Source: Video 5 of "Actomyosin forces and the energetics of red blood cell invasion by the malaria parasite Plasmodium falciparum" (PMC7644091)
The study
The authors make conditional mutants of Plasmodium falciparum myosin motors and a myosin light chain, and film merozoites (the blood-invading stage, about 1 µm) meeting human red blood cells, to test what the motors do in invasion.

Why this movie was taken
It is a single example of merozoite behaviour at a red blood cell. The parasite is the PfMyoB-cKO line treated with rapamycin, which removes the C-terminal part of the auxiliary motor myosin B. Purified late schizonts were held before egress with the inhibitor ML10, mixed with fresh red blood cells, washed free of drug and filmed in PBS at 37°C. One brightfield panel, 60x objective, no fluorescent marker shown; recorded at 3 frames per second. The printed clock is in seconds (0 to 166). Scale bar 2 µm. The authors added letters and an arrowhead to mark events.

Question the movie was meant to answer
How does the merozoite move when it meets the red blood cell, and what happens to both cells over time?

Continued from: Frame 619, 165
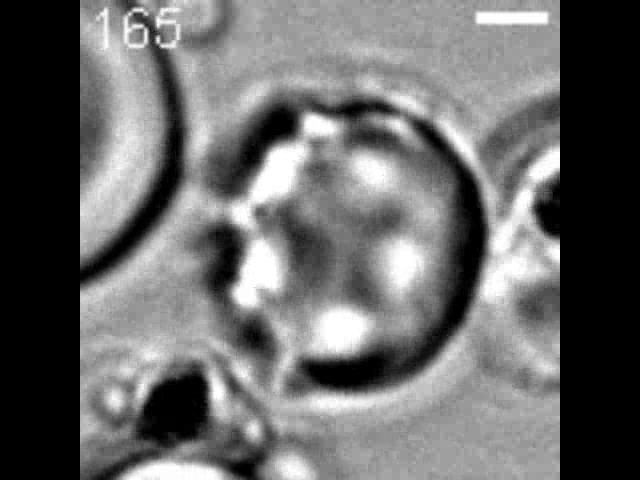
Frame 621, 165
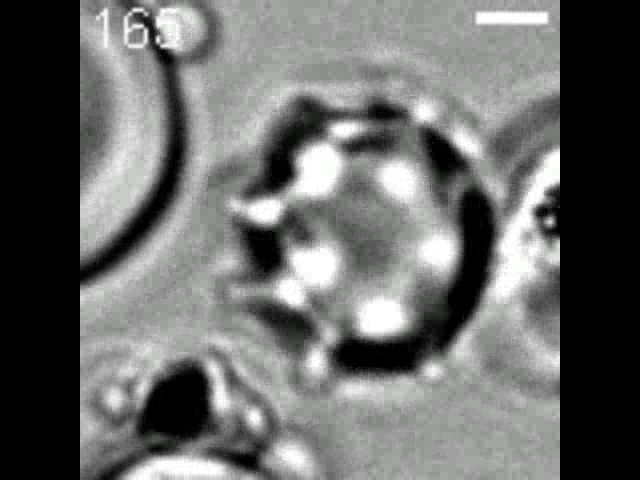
The red cell is suddenly a fuller echinocyte, with crenation now around nearly its whole edge. The far rim, the last smooth stretch, breaks into notches with small bright tips beyond it, and tips also appear at the lower corners. The bulges round up into a tighter ring, about 2.3–2.7 µm apart, as the cell narrows. Membrane drawn into spicules would reduce the outline, and water loss could add to it. The clock still reads 165, yet the host changes about five times more than in a usual step, while the neighbouring red cell hardly moves. A gap in the recording is therefore likely, although abrupt release from the neighbour's adhesion could also let the cell snap into shape, so I would not infer a rate.

The flank facing the neighbouring red cell retreats by up to 1 µm and the bulges lie about 1 µm nearer the schizont, while the edge facing that cell stays put: the buckled side has drawn in, and the cell may also have rolled. The small spot beside the lower bulge is separate again, with a thin process pointing outward, so calling it a transient fold was probably wrong; it looks like a developing spicule.

The parasite remains unresolvable. The schizont's haemozoin looks looser, without clear egress, and the host shows no recovery by the end.

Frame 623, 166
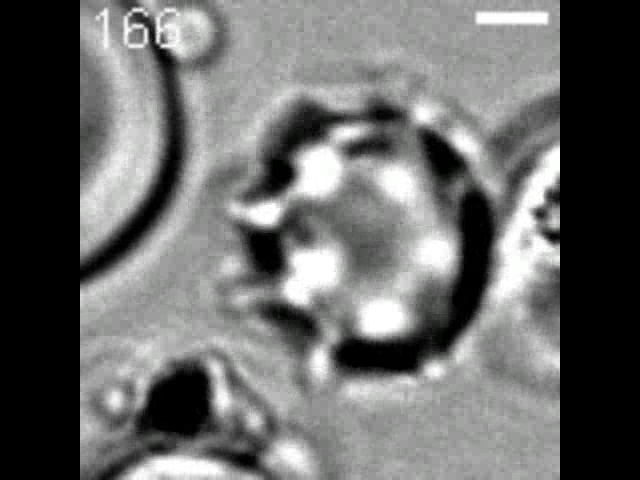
The red cell holds its echinocyte shape over this last second, so the crenated state is stable on this timescale even though its membrane still fluctuates. The five large bulges stay within about 0.1 µm of their places, as expected if spectrin elasticity and membrane bending hold each one where it formed. The finer projections are more mobile: the small spot beside the lower bulge fuses with it again and its thin outward process fades, while the tip facing the neighbouring red cell becomes slimmer and slightly bent. Because that spot keeps separating and merging, neither "transient fold" nor "developing spicule" is settled; a small, flexing spicule at the resolution limit fits both views.

Dark patches remain between the bulges, but none can be assigned to the parasite. The schizont's haemozoin spreads into a looser ring, without clear egress. The host has not recovered, but in other work recovery takes minutes, so the movie ends too early to test it.

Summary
A *Plasmodium falciparum* merozoite must grip a red cell, point its apex at the membrane, form a tight junction and drive itself in, mainly with myosin A. Here one merozoite travelled over the host at about 0.75–1.1 µm/s until roughly 22 s. It then stayed on one small patch of membrane, probably held by adhesins, and turned on the spot, mostly in one direction: nearly a full turn between 26 and 34 s, with slower bouts in the same sense to about 56 s, interrupted by a brief collision with another merozoite (47–49 s). It became steadily rounder and smaller from 58 s, and from 62 s its profile shrank into a faint dark spot at the same site, probably as it entered a vacuole. The authors' "I" lasted about 15 s. The host kept its disc shape for about 30 s more, then began to crenate at about 108–109 s. Buckling started on one side, proceeded partly in abrupt steps and reached nearly the whole edge in the last frames, after a jump that probably hides a gap in recording. Rhoptry material added to the membrane may drive this; in other work calcium entry was not required [PMC4344246]. The host had not recovered by 166 s.

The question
The movie answers this partly. The merozoite moves across the host (0–22 s), turns on one patch (22–57 s), aligns and probably enters (58–78 s), and the host crenates after a delay (109–166 s). The sequence of poses and the crenation are clear. Gliding cannot be separated from tethered rolling, the apex and junction are not visible, and entry is inferred from fading contrast along the line of sight. The host showed no strong deformation before entry. About 45 s pass between "A" and "I", against an average of 9–13 s for the whole pre-invasion phase in intact strains, whereas the wait from the end of entry to crenation, about 31 s, is ordinary [PMC4344246]. A long wait before entry, with later steps near normal, fits the authors' caption to a companion film, that loss of myosin B on average delays the start of internalisation. This one cell cannot prove it, because there is no control cell here, and excision of the gene in this parasite is not shown.

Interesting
1. The attached merozoite turned predominantly one way, about 300° in 8 s at its fastest. Random tumbling should reverse more often, so the motor may be pulling around an off-centre grip, and a parasite slow to engage its apex might spin for longer. The sense of turning is fairly secure; the cause is a guess. Labelled apices filmed faster, with and without an actin inhibitor, would test it.

2. The merozoite entered without visibly strong host deformation. Most, but not all, invading merozoites deform the host strongly [PMC4344246], so deep wrapping may be dispensable for some cells, or this host may be unusually compliant. Moderate confidence, since a shallow dent facing us could be missed. Fast volumetric imaging of a host membrane dye, with membrane tension measured, would test it.

3. Crenation began on the side touching another red cell, and the entry site lay off-centre toward that same side. Adhesion or rhoptry material spreading from the entry site could set where buckling starts. Some bulges then appeared within about a second and settled 2.3–3 µm apart, which suggests snap-through buckling set by spectrin elasticity and membrane bending. The asymmetry and spacing are clear, but the causes are unknown. Isolated hosts with mapped entry sites, and hosts with altered spectrin, would separate these.

